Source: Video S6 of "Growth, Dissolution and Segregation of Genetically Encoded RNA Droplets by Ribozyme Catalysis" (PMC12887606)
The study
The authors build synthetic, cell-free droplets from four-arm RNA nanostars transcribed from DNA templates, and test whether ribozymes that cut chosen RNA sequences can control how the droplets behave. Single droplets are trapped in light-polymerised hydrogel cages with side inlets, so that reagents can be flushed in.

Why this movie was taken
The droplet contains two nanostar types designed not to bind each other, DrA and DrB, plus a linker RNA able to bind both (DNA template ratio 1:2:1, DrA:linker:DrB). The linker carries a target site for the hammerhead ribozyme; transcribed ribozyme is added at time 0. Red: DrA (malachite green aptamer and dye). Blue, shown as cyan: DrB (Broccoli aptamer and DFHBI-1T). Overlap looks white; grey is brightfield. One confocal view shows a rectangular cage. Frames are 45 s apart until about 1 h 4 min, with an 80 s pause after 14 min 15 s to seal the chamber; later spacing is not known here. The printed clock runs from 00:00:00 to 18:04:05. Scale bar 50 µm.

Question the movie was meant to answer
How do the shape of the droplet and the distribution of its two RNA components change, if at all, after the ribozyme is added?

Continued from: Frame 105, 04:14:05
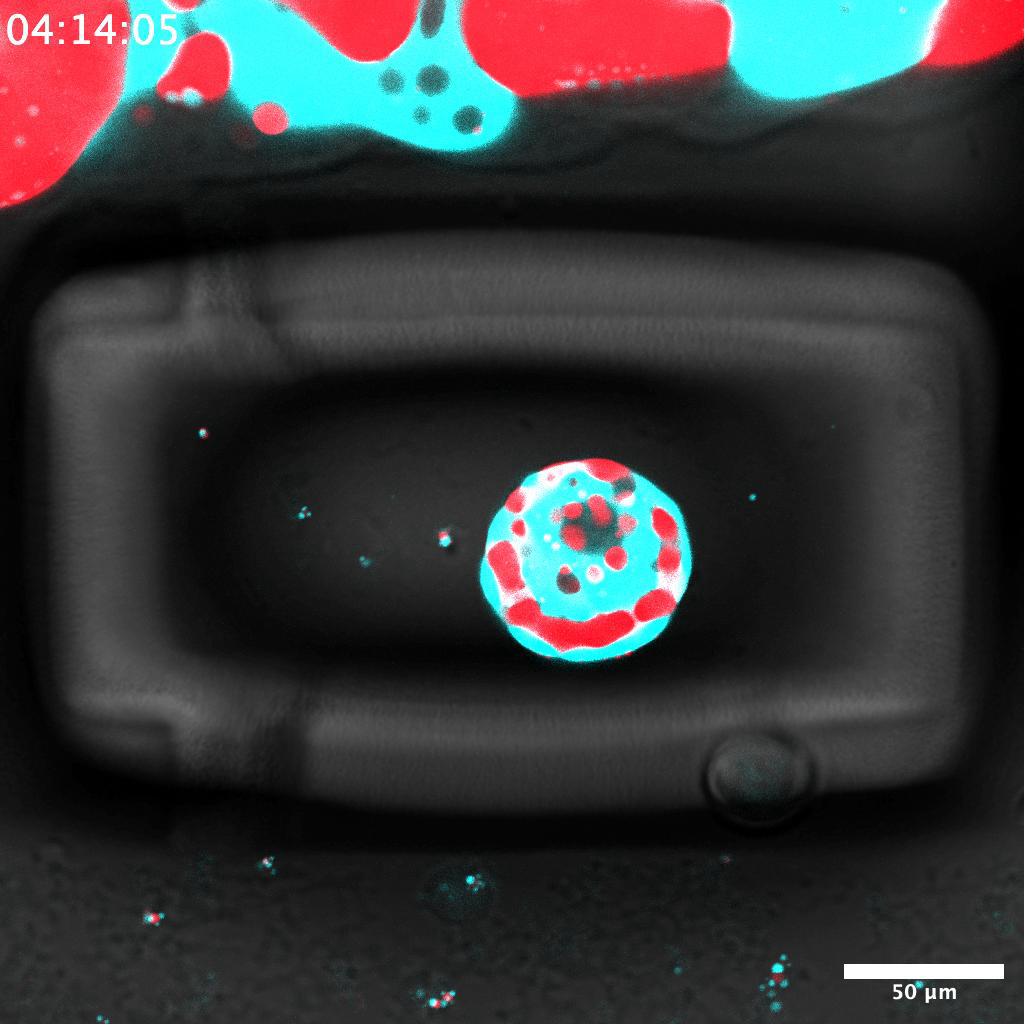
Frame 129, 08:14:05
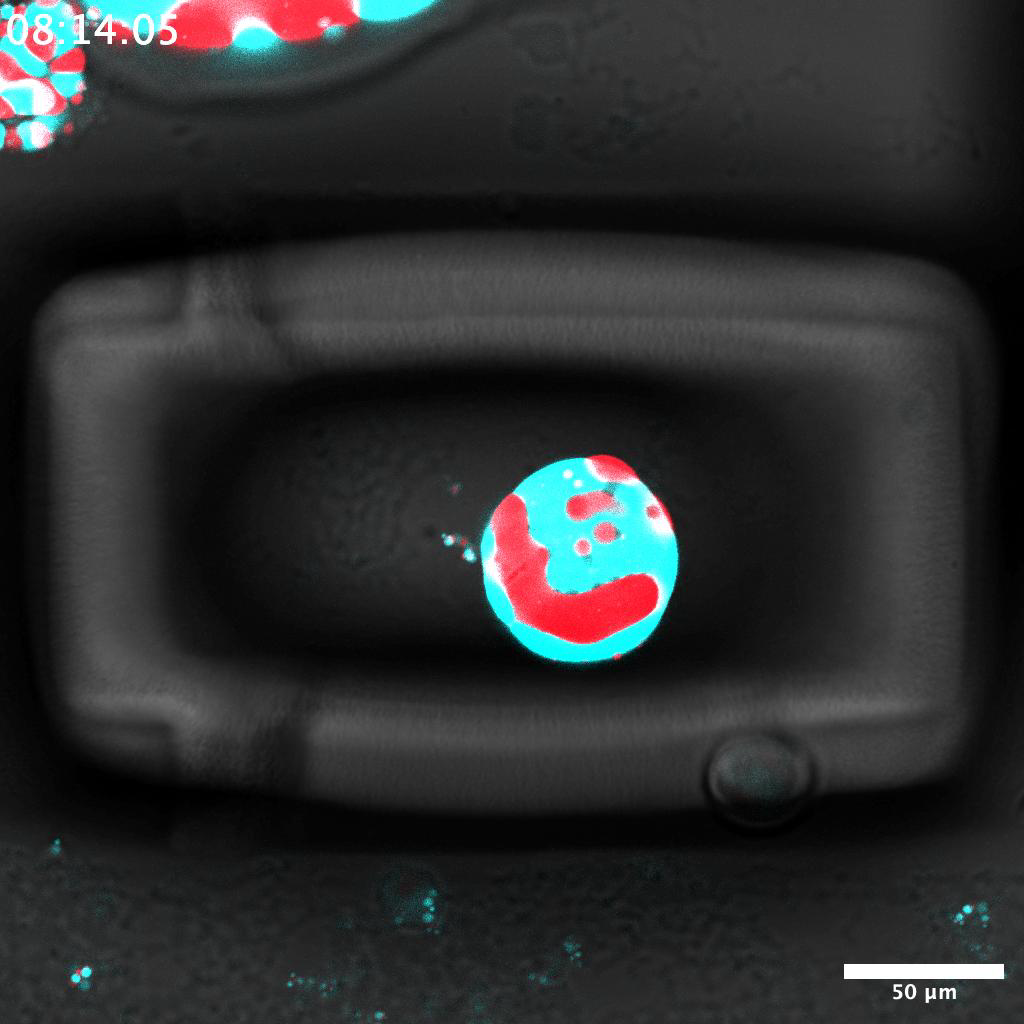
The trapped droplet's cavity closes while DrA gathers into one large domain, so both RNAs are evidently still fluid after eight hours. DrA beads first bulge further into the cavity and DrB fills in around them. The space is small by about 5 h 34 min and essentially gone by 6 h 14 min; two of the beads then fuse. Inward flow driven by interfacial tension, with solvent expelled, probably explains this, though RNA settling onto the chamber floor would look similar in this plane.

The large DrA domain grows by successive joins. The lower arc takes in the piece at its right end by about 4 h 54 min. The left DrA pieces then join it, mostly between 6 h 54 min and 8 h 14 min, making a bent body roughly 75 µm long. Pale overlap between them clears, suggesting that DrB stacked there withdrew. DrB still borders most of the outline, but DrA meets solution at the upper right. The droplet narrows to about 62–63 µm wide. Its bent DrA domain shows that relaxation is unfinished.

The outside body largely leaves the field, with DrB lenses seated along its DrA edge. A cluster with much finer domains drifts in by 7 h 34 min, so coarsening differs between bodies. Smaller clusters come to rest against the trapped droplet without visibly merging.

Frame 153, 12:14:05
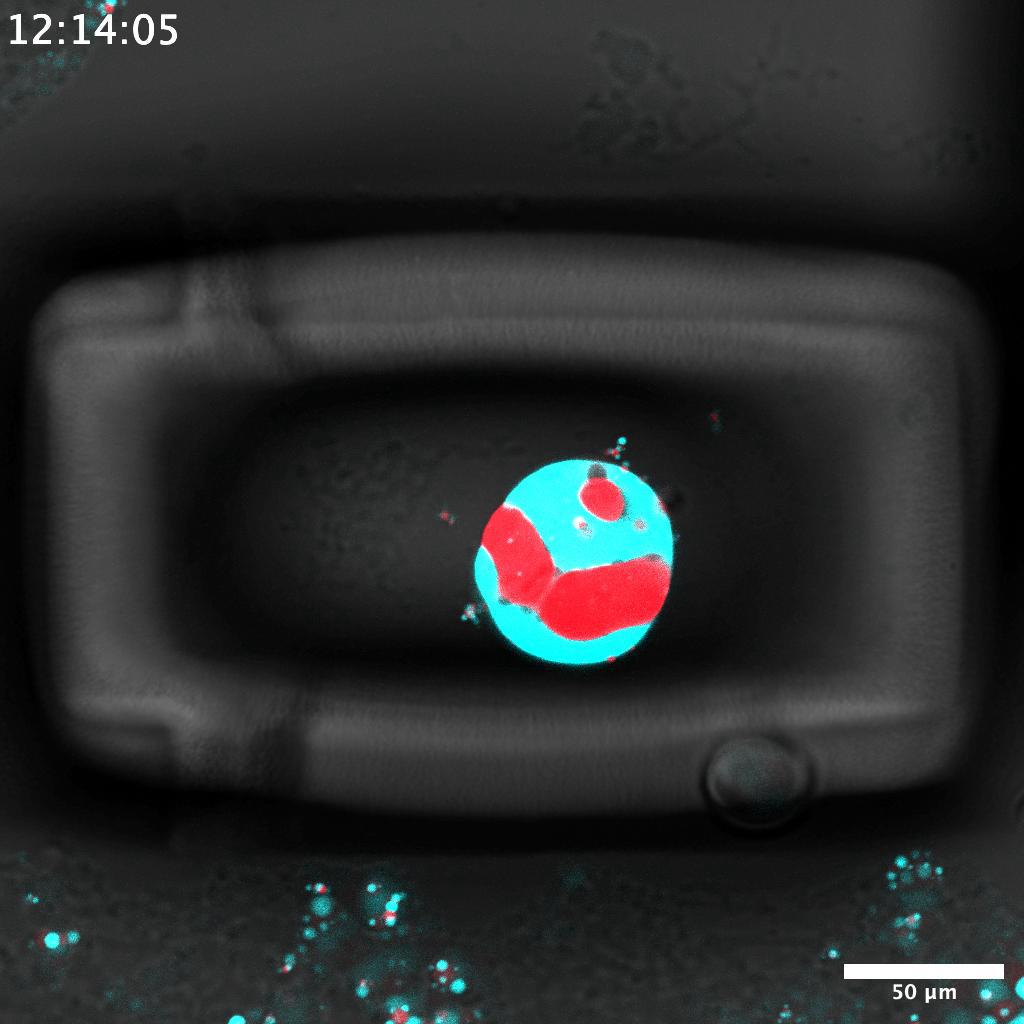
DrA is thickening and now crosses the trapped droplet from one side to the other, so DrB is divided in this plane, though it may still connect above or below. The two arms of the bent DrA body shorten and swell, the lower one from about 17 to 24 µm thick, as expected for a liquid reducing its interface. They do not round up as one: by about 10 h 14 min the bend narrows, and a faint seam remains there. A thin DrB film or lobes at different depths could explain this, so the joining I reported may be partly undone.

The upper DrA pieces gather, mostly by 10 h 14 min, into one oval about 14 µm across, while DrA on the upper-right rim fades, by retracting or leaving focus.

The droplet stays about 62–64 µm across, so rearrangement now far exceeds shrinkage. Small gaps along DrA–DrB contacts, probably solvent, again fit weak adhesion. Outside, the large bodies leave and more small clusters of separate DrA and DrB droplets appear, probably drifting or settling in.

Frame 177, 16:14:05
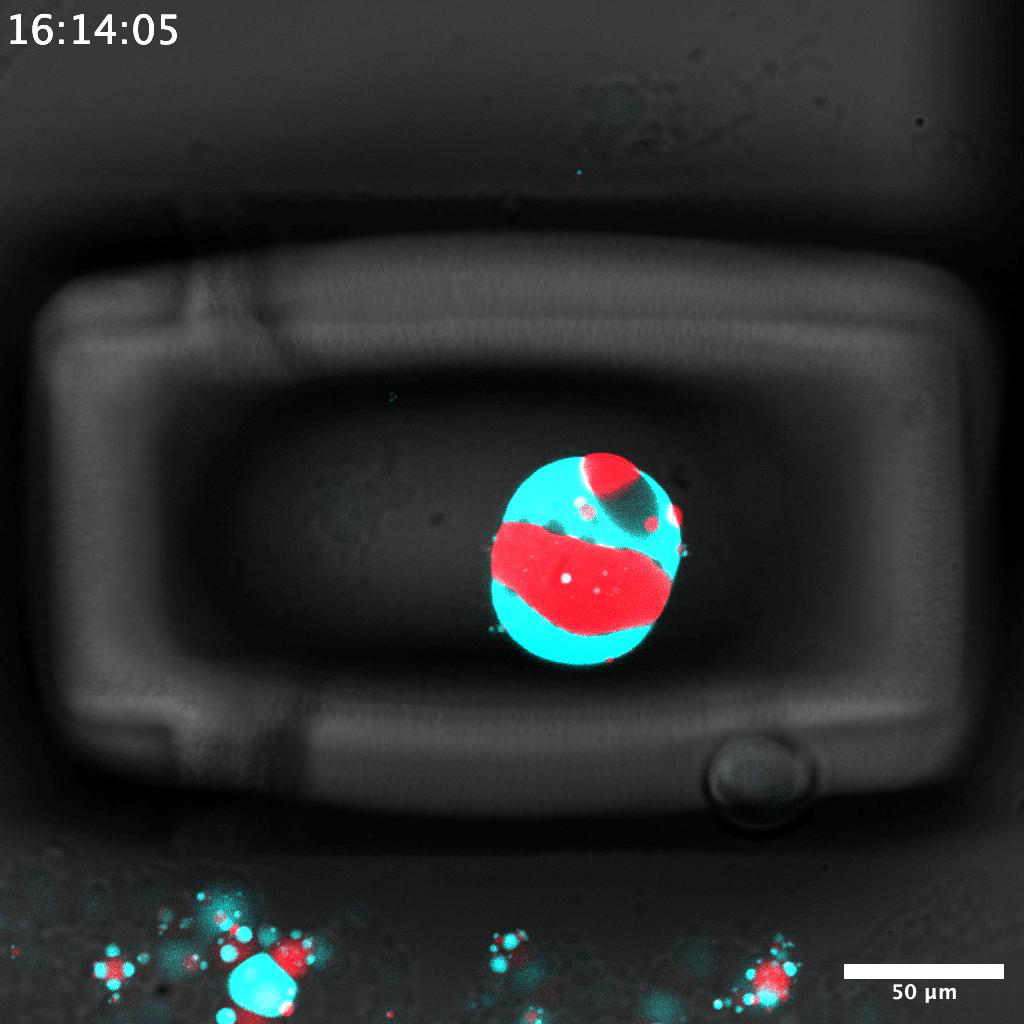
DrA's two arms finally merge within the trapped droplet, showing that its RNA is still liquid after 16 hours. The seam between them sharpens by 13 h 34 min, shortens to a lens by 14 h 14 min and then rounds into a bead rich in both signals. This supports the DrB-film explanation: the film probably retracted under interfacial tension, leaving DrB enclosed by DrA. The joining I reported at 8 h 14 min was therefore premature. Once joined, DrA loses its bend and becomes a continuous band about 28 µm thick, with DrB on both sides.

The upper DrA oval meets DrA newly visible at the rim from about 12 h 34 min and becomes a surface cap about 17 µm wide. A dim pocket, probably solvent with some out-of-focus DrB, opens beside the oval at about the same time and enlarges while the cap forms. Small gaps along the band's upper edge again suggest weak adhesion.

The droplet changes shape without shrinking in this plane. As the DrA band shortens from about 67 to 60 µm, the droplet narrows along it to about 59 µm and lengthens across it from about 67 to 69 µm. A contracting DrA band that draws in its DrB neighbours would explain this, so reshaping is unfinished. Outside, clusters of touching but unmixed DrA and DrB droplets drift through, again fitting partial wetting.

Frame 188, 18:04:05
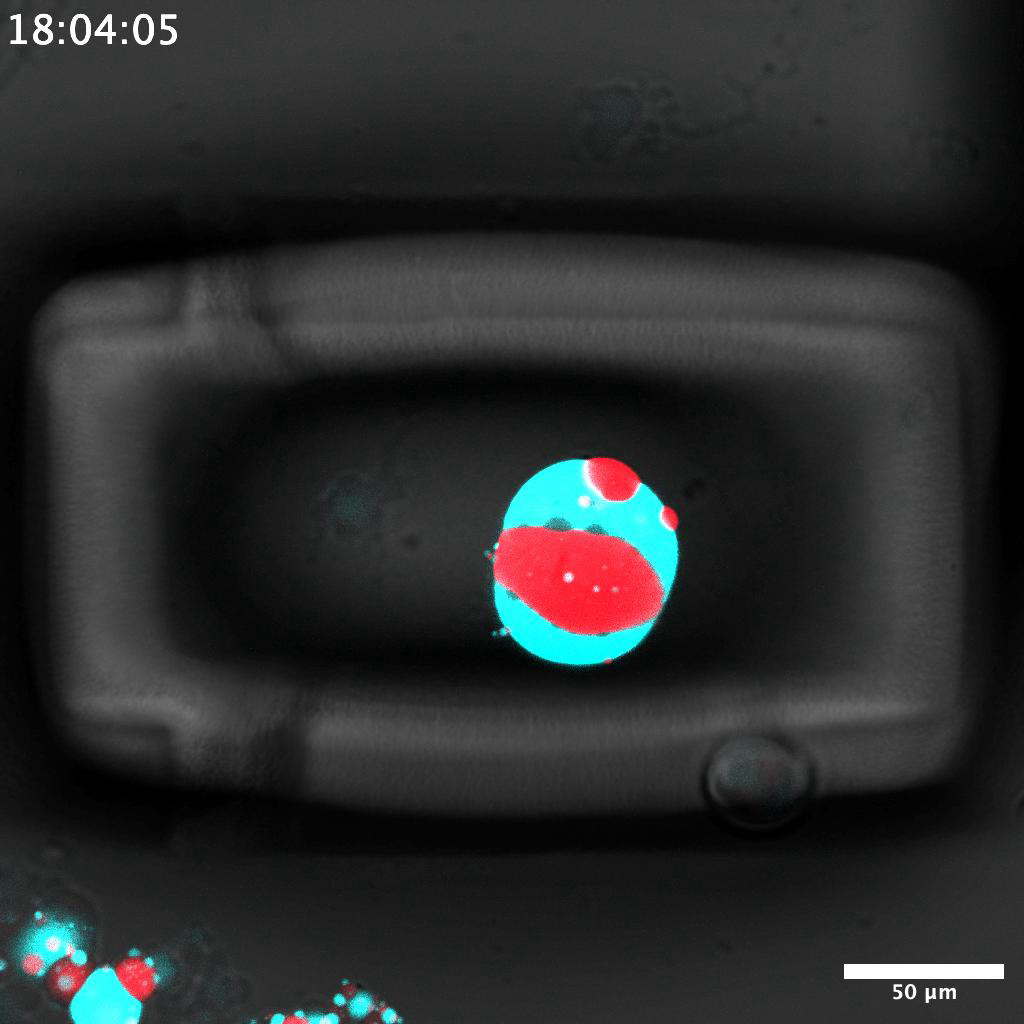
The trapped droplet loses its last large pocket and DrB closes over it, so its RNA still flows after 18 hours. The pocket beside the DrA surface cap widens slightly until about 17 h 14 min, narrows by 17 h 24 min and is gone by 17 h 44 min. During this collapse the droplet loses about 115 µm² of its in-plane area, close to the roughly 140 µm² of the dark pocket. Solvent therefore probably escaped and interfacial tension drew DrB in, rather like vacuoles that pop on reaching the surface of DNA-nanostar droplets (PMC10275875), though no opening is resolved and DrB moving in depth could contribute. The DrA cap then rounds into a lens about 17 µm wide against DrB, with a smaller DrA bead at the rim.

The DrA band shortens from about 60 to 54 µm and becomes more oval, still nearly spanning the droplet, which is now about 58 by 67 µm. A few small gaps remain along its edges, and the enclosed DrB-containing bead persists. Separate DrA pieces mean coarsening is unfinished.

Overall, a mixed droplet became large, touching DrA and DrB domains without splitting. This fits ribozyme cutting the linker while partial wetting holds the phases together, but this movie has no ribozyme-free control.

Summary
DrA and DrB nanostars form one mixed RNA liquid at time 0 because the linker pairs with both; only faint DrA-leaning flecks show near the rim. Ribozyme cleavage should remove these bridges, leaving each type to bind its own kind. The trapped droplet first swells from about 65 to 76 µm (between about 6 and 26 min). Distinct DrA-rich patches appear near its rim by 11–15 min, and fine domains fill the interior by about 24 min. Gaps, probably solvent, join into a cavity about 38 by 25 µm by 42 min. Over the following hours, domains of the same RNA merge and the droplet shrinks. The cavity closes by about 6 h 14 min, and two DrA arms fuse into a thick band after about 14 h. The RNA therefore remains mobile, and interfacial tension probably drives these changes. At 18 h the droplet is about 58 by 67 µm, with large DrA and DrB domains still touching. The large body outside the cage demixes too, but coarsens much faster.

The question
After ribozyme addition, the two RNAs change from overlapping throughout (00:00:00) to a fine mottle (00:26:05), patches (01:34:05), arcs and beads (04:14:05), and finally a DrA band and smaller DrA pieces bordered by DrB (18:04:05). The droplet swells, hollows, refills and ends close to its starting size and slightly elongated, without splitting. Curved DrA–DrB contacts indicate partial wetting. The movie answers clearly how composition and in-plane shape change, but only partly why: it fits linker cleavage, yet has no ribozyme-free or inactive-ribozyme control and does not report cut linker. A companion recording without ribozyme shows single-type droplets staying uniform for 22 h, but it cannot test demixing. One optical plane also leaves volume and connections in depth uncertain.

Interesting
1. The trapped droplet swells, then forms a temporary cavity. Linker loss may loosen the network before its separated RNAs condense and expel solvent, or cut linker may inflate vacuoles osmotically, as proposed for DNA-nanostar droplets (PMC10275875). Companion droplets, in which the nanostars themselves are cut, show swelling with the hammerhead ribozyme and fusing vacuoles with the hairpin ribozyme. The swelling and cavity are clear in this plane; the mechanism is uncertain, and lift-off from the floor is a less likely alternative. Z-stacks with an inert solvent dye and an inactive ribozyme would test this.

2. The outside body briefly forms a DrB skin over a DrA band. The skin is continuous at about 34 min, has its first gaps by 44–50 min and is broken up by 64 min. The surface may direct early demixing before coarsening overrides it. I am confident in the sequence, moderately in this cause. Swapping the aptamers and measuring each phase's surface tension would test whether sequence or label matters.

3. The outside body coarsens much faster than the trapped droplet, while some small droplets stay mixed for longer. Ribozyme access, size or confinement could explain this; the difference is clear, its cause is not. Tracking labelled ribozyme and cleaved linker in size-matched caged and free droplets would separate these.

